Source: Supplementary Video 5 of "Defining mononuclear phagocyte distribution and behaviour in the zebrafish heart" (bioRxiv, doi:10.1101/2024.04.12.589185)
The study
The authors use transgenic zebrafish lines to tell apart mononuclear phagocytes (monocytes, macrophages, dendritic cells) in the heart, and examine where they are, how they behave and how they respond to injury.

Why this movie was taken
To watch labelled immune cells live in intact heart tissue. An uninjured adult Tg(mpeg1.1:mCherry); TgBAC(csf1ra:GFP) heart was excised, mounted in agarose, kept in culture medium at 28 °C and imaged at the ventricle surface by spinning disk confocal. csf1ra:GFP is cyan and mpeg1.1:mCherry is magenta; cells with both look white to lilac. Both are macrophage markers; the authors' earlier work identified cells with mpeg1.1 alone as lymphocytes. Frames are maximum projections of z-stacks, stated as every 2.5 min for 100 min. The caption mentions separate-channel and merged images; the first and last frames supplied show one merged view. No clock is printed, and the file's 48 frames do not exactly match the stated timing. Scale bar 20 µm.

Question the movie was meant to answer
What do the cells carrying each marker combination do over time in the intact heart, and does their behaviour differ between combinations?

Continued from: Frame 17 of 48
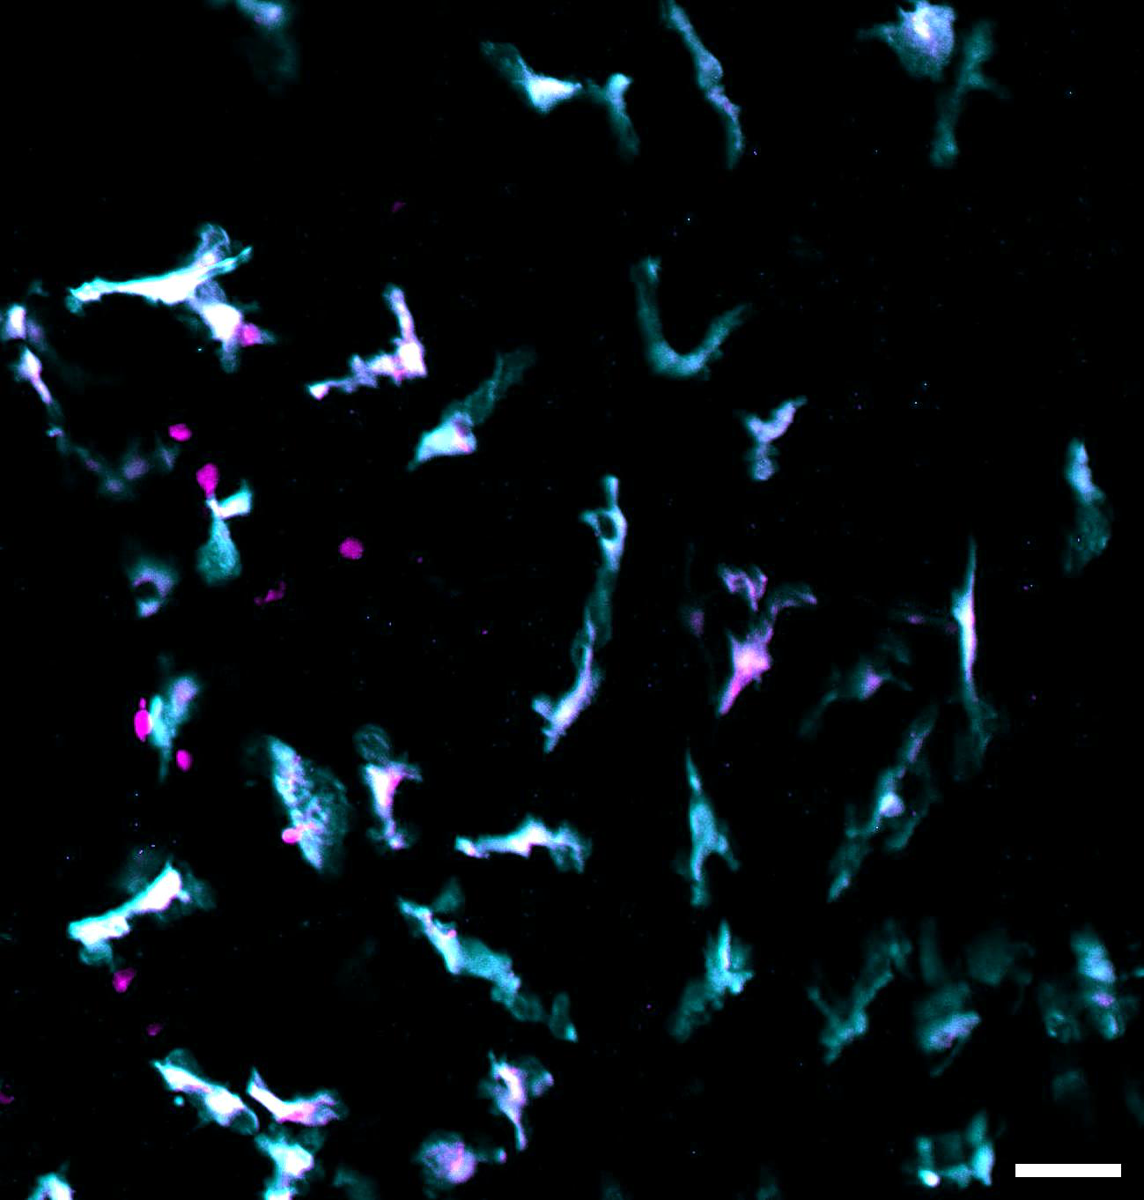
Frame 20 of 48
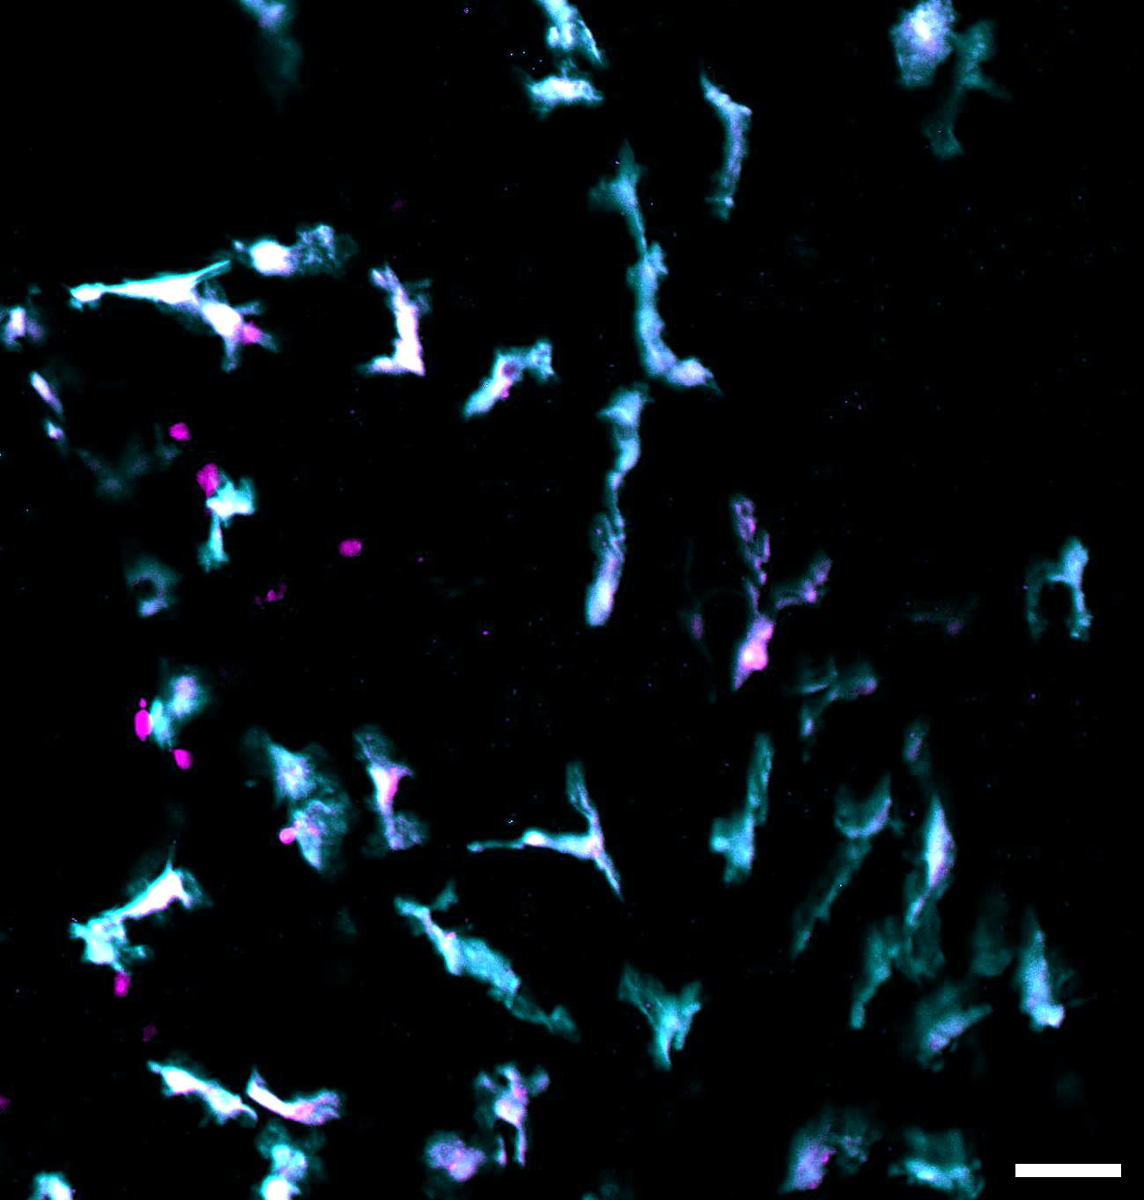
The double-positive macrophages are now lining up end to end as well as patrolling. A csf1ra-rich, U-shaped macrophage above the hairpin cell straightens as one cell descends to its upper end and a small forked cell closes on its lower end. From below, the hairpin cell's old neighbour pushes its front toward them, and the hairpin cell follows, pulling in about 22 µm of rear within one frame, probably as adhesions release under myosin tension. About five cells so form a near-continuous column. Their boundaries can't be resolved, but contact or overlap is likelier than fusion. A shared unlabelled fibre or vessel may guide them.

The neighbour's loop moves up with it before becoming hard to make out, favouring a fold or vacuole in the cell over an obstacle fixed in the tissue.

A spindle-shaped macrophage travels about 40 µm behind its sheet, passing neighbours with similar orientation (5–6 µm/min at the stated interval). Another raises two competing prongs and keeps one. A ruffling cell crawls off a bright elongated macrophage, so that apparent single cell was probably two.

The mpeg1.1-only cells remain almost stationary nearby.

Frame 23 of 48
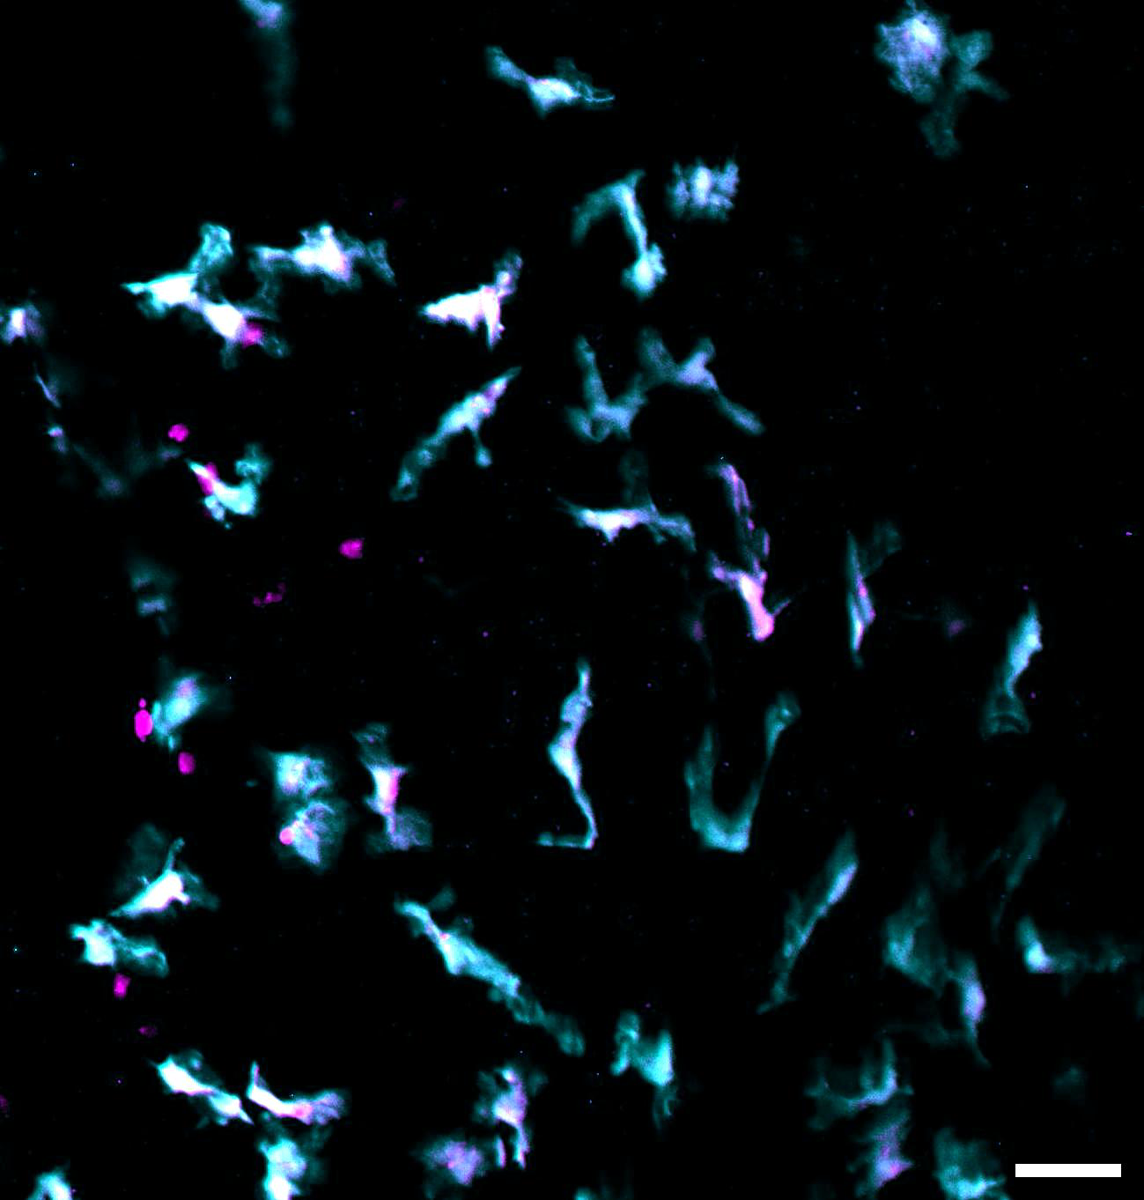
The double-positive macrophages break up their end-to-end column and take new directions. Four distinct outlines emerge, the uppermost perhaps still two overlapping cells, joined briefly by only a thin strand before two of them part, which supports contact over fusion. The lowest contracts, then spreads across the old axis within about one frame, so any shared fibre or vessel guides these cells without confining them. Two middle cells branch and appear to touch again, as if contacts form and release freely. The loop seen earlier is visible again in the cell just above the lowest, so it persists and travels with its host.

Elsewhere, a bright macrophage shortens into a ruffled bar, then moves on (about 15 µm overall), while its neighbour roughly doubles in length to about 35 µm. Probably contraction alternates with fresh actin-driven protrusion. The mCherry-rich cell swaps one branch for another on its opposite side. Two cells flatten against the same straight line while others cross that level unbroken, so they may be following an unlabelled edge such as a muscle fibre, though an artefact isn't excluded.

The mpeg1.1-only cells stay put; one keeps apparent contact while its macrophage draws in a long process and reshapes beside it.

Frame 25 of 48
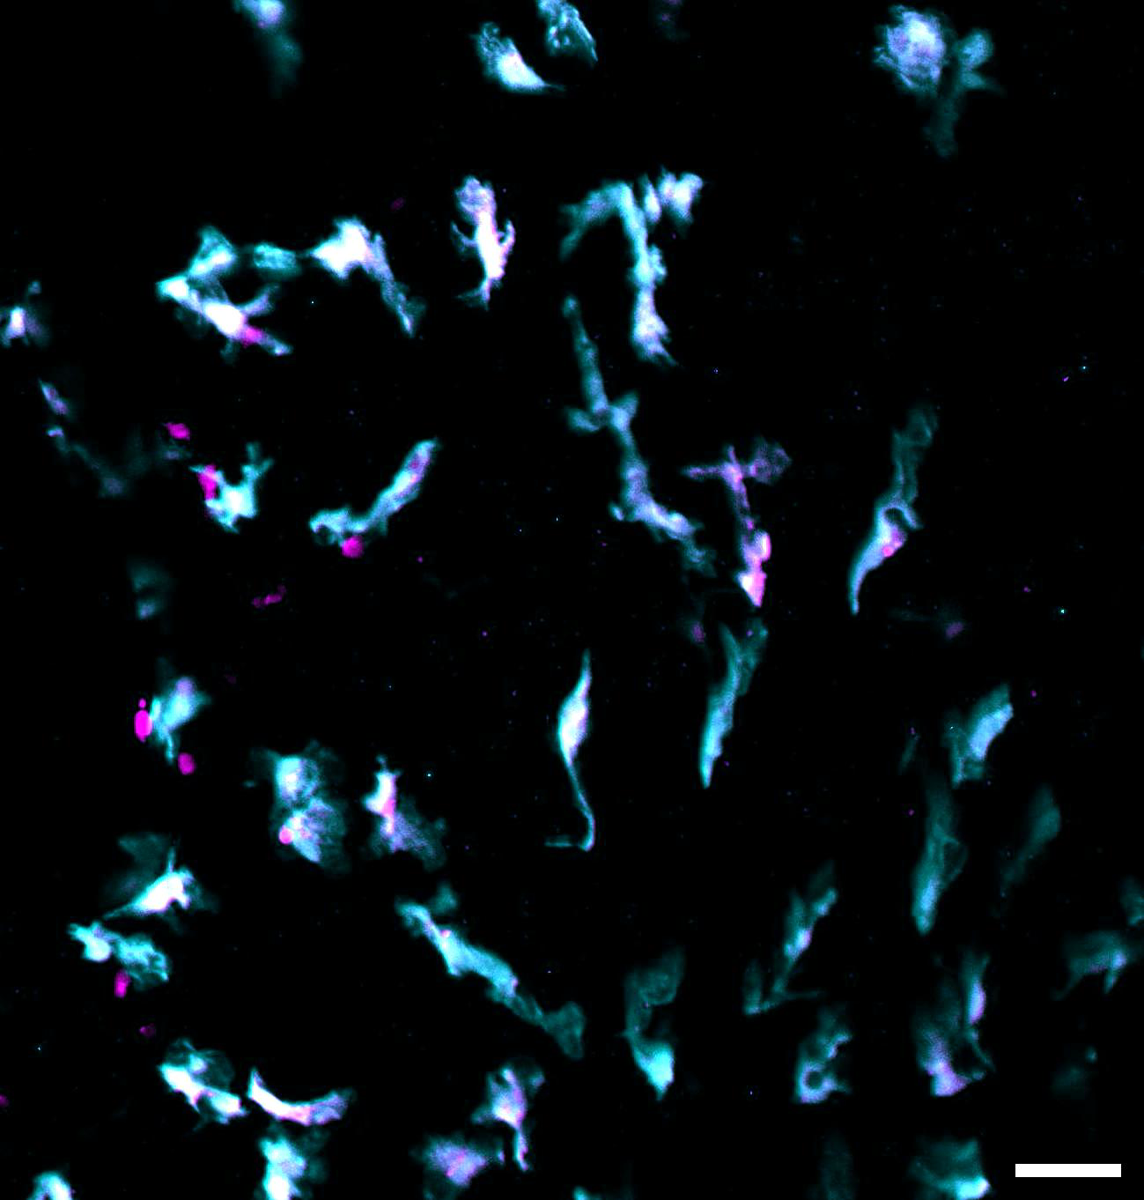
The double-positive macrophages keep exchanging partners as they patrol, and one now reaches an mpeg1.1-only cell. Its front comes alongside the isolated small cell and bends past it, while its rear advances about 20 µm (roughly 4 µm/min at the stated interval). The small cell stays put, so the macrophage again creates the apparent encounter; whether it is sensing a surface cue or just following its path is unclear.

In the broken column, one middle cell probably draws upward beneath the T-shaped cell, though extension of the T could look similar. The other stretches both ways and apparently meets the lowest cell, so a new end-to-end chain forms.

The U-shaped macrophage loses its bend and straightens toward the mCherry-rich cell, probably by releasing rear adhesions behind one dominant front. To its side, a neighbour's sheet extends about 20 µm with a looped fold. Compact double-positive cells and the other mpeg1.1-only cells remain nearly stationary.

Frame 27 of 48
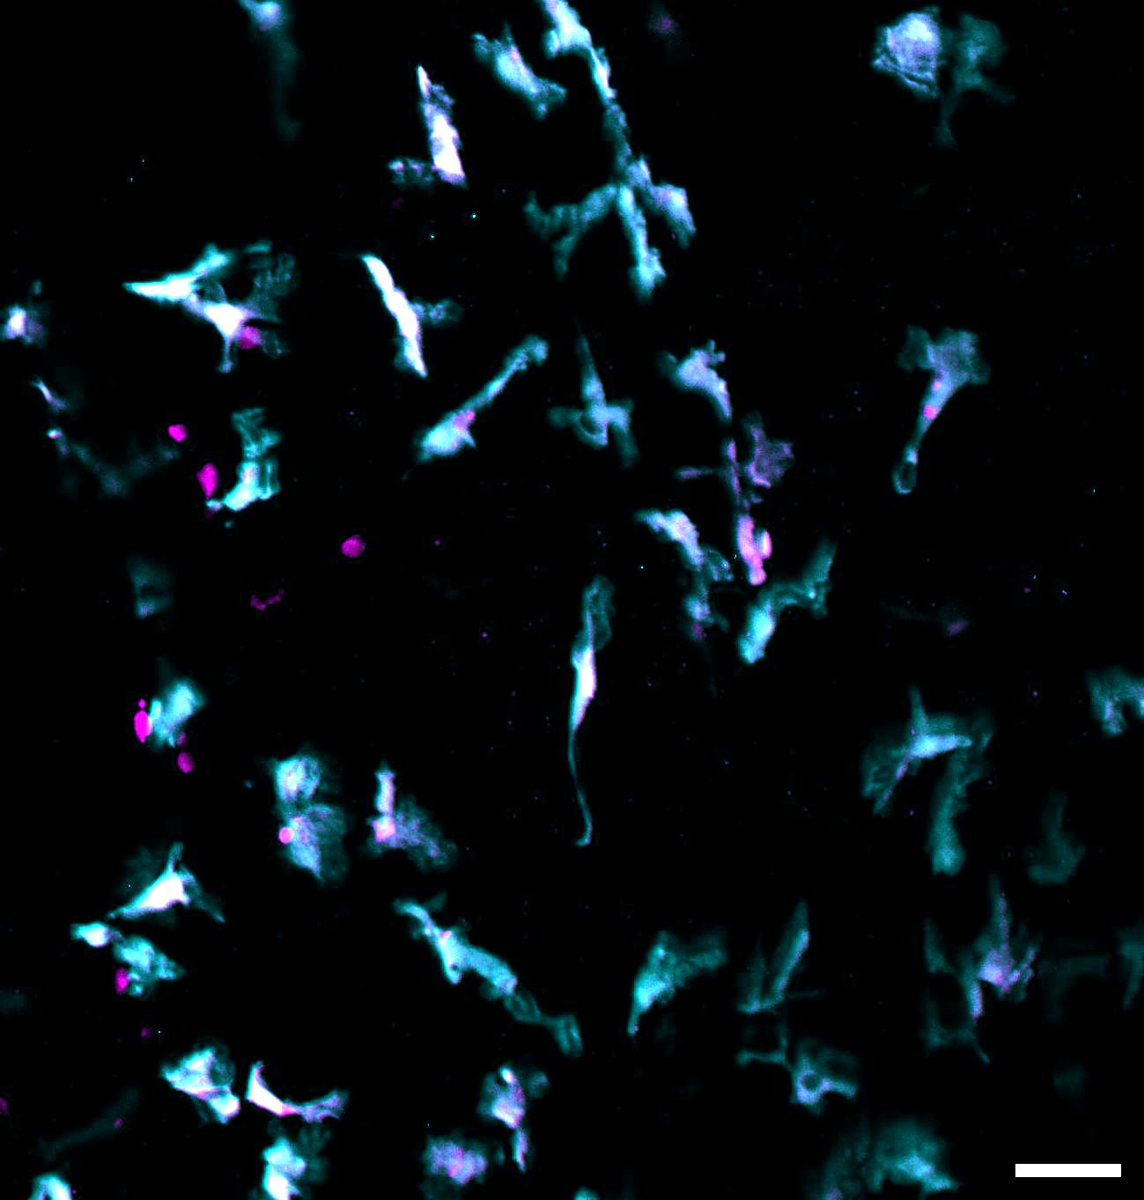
The double-positive macrophages leave sampled sites as readily as they arrive. The one beside the isolated mpeg1.1-only cell reverses: the end that had bent past the small cell withdraws about 24 µm (near 5 µm/min at the stated interval), so any sampling was again brief and left the small cell unmoved.

The new column chain breaks within one frame. A separate cell emerges from the T-shaped cell's stem and heads for the mCherry-rich cell, supporting my view that a middle cell had moved up beneath the T. The T then joins a macrophage extending from above.

A bright macrophage advances about 23 µm; a ring about 5 µm wide at its front lasts one frame, perhaps a macropinocytic cup. Another fans out, dragging a looped tail. Its mCherry spot travels with it, so it is probably internal: lysosomal mCherry, which survives acid better than GFP, or less likely engulfed material. Compact double-positive cells barely change.

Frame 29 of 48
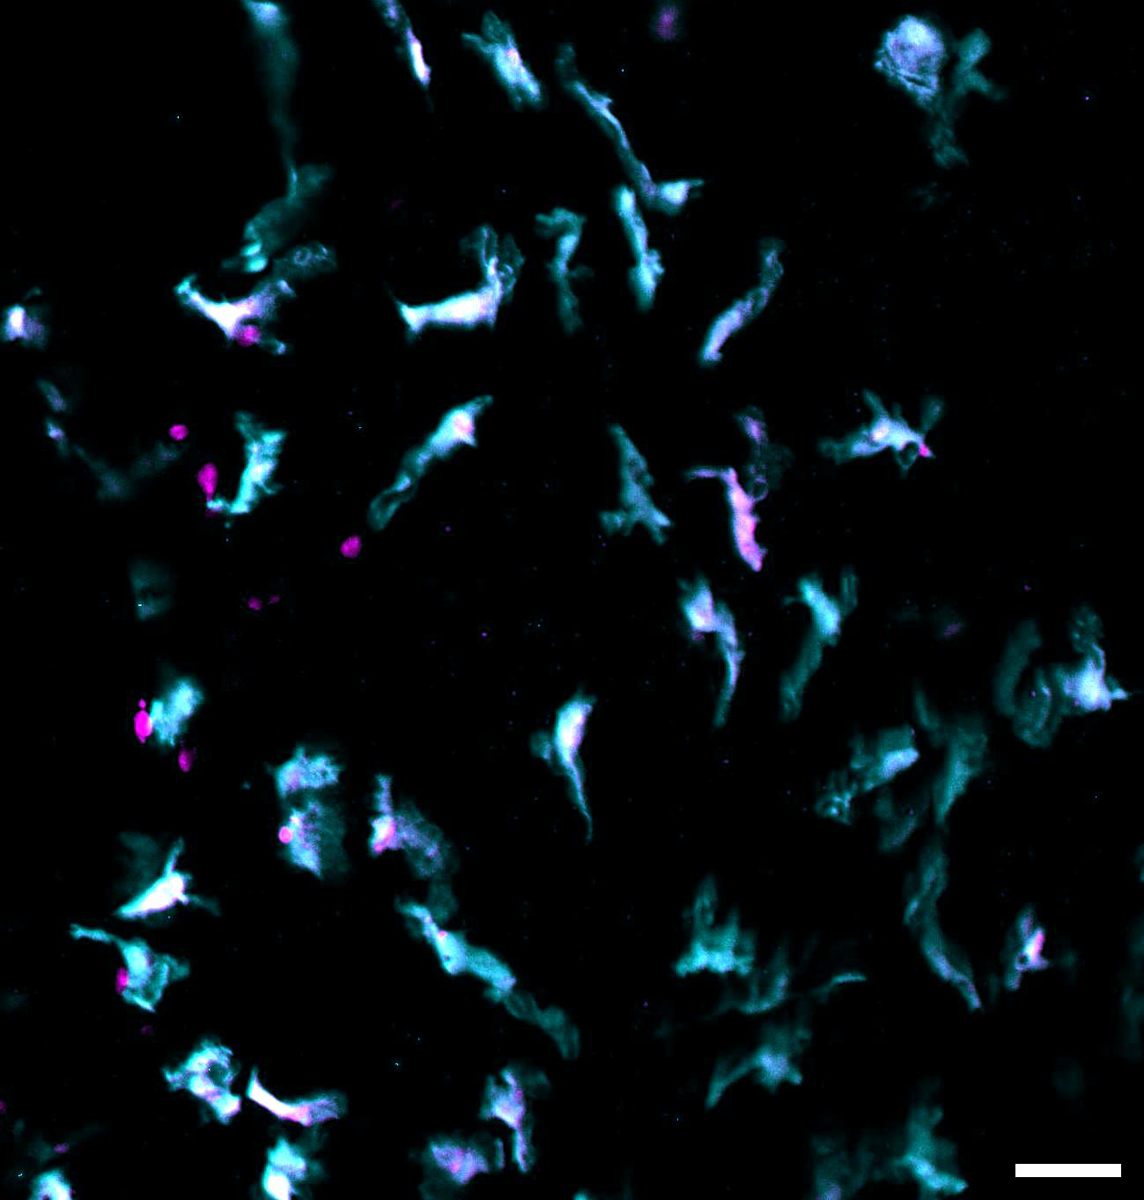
The double-positive macrophages are breaking contacts and redirecting themselves by replacing one front with another. The T-shaped "cell" in my earlier notes now separates into three cells, with one arm belonging to the macrophage from above, so the T was a temporary meeting. The cell that left its stem appears to touch the mCherry-rich macrophage for about one frame, then backs off roughly 15 µm as that partner gathers its body.

A bright bar-shaped macrophage enlarges a ruffled side sheet, then swings its body nearly 90° behind it, probably as actin growth at the new front overrides the old axis. The long-tailed central cell instead pulls in its upper front by about 20 µm while its tail holds.

The macrophage beside the isolated mpeg1.1-only cell extends a thin looped process back toward it, stopping just short. Repeat visits could mean attraction or simply a reused path; the small cell stays put. The travelling mCherry spot now sits at its host's reshaped tip, so a surface-attached particle remains possible.

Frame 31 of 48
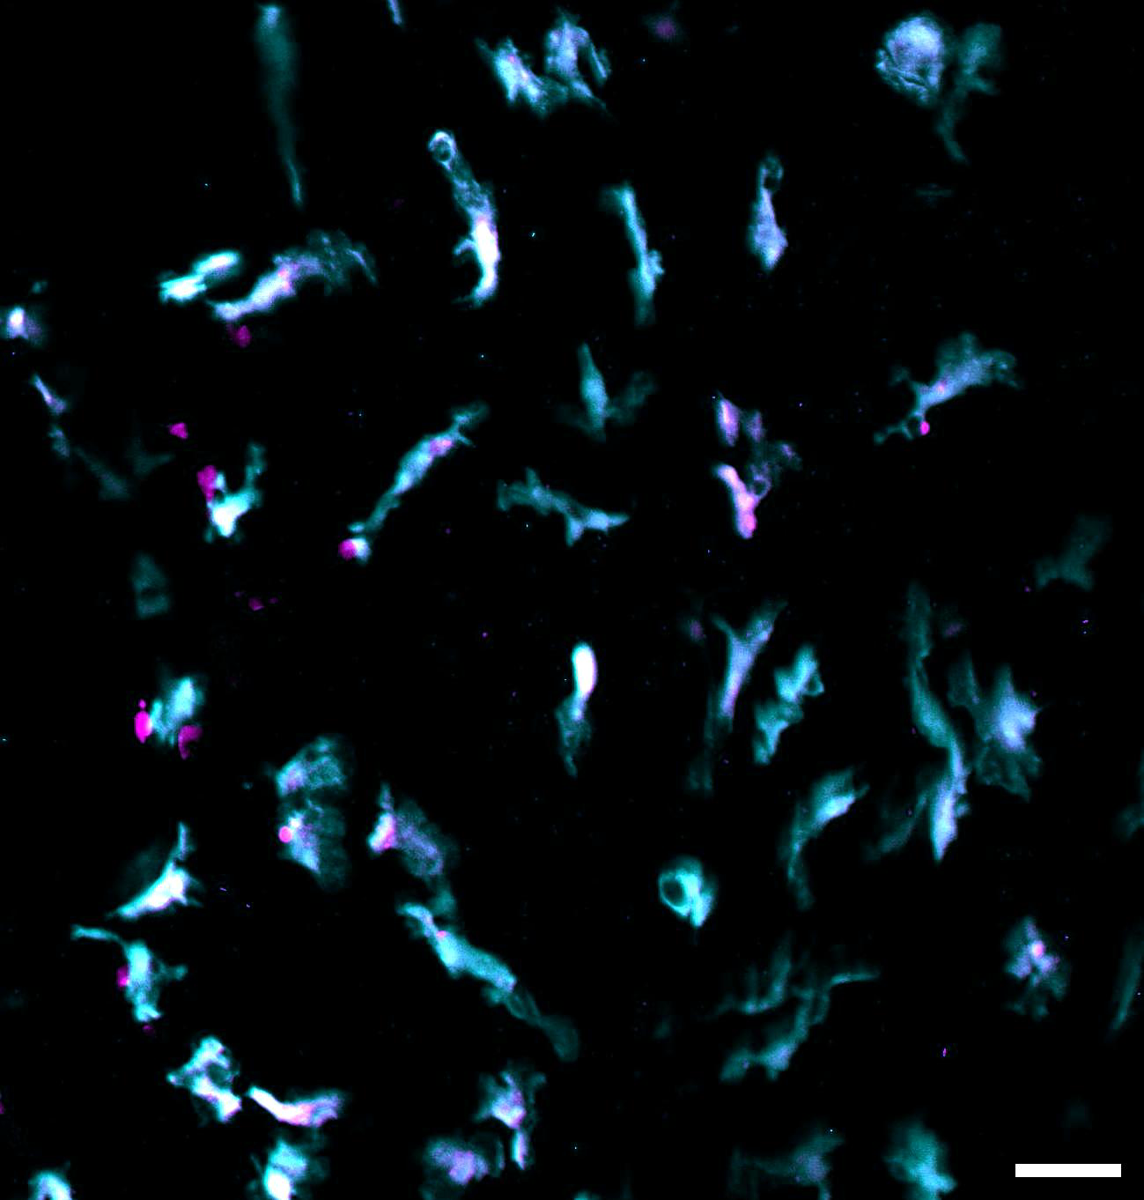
The double-positive macrophages now return to a sampled cell and complete turns begun earlier. The macrophage near the isolated mpeg1.1-only cell first forks, then abandons the arm pointing away and extends a knob-tipped process to apparent contact. It is the same macrophage on every visit, shuttling along nearly the same diagonal, so a fixed path explains the contacts at least as well as attraction.

The bright bar-shaped macrophage finishes its turn: its body gathers under the new sheet, its old tail retracts, and it stretches along the new axis with a ring at the tip. That ring forms within about 2 µm of where one appeared five frames earlier, at a place left empty in between. The central cell likewise releases its long tail and moves up about 12 µm, probably as myosin contracts the rear.

Another macrophage rounds up around a dark space about 5 µm wide, where two prongs had closed early in the film. Holes that recur at one place suggest fixed, unlabelled structures more than macropinosomes.

The macrophage carrying the mCherry spot briefly reaches the mCherry-rich cell, then moves away with the spot in a thin process at its rear. A lysosome in the tail or an attached particle would both look like this.

One mpeg1.1-only cell shifts about 4 µm and curves against its macrophage; most stay put.

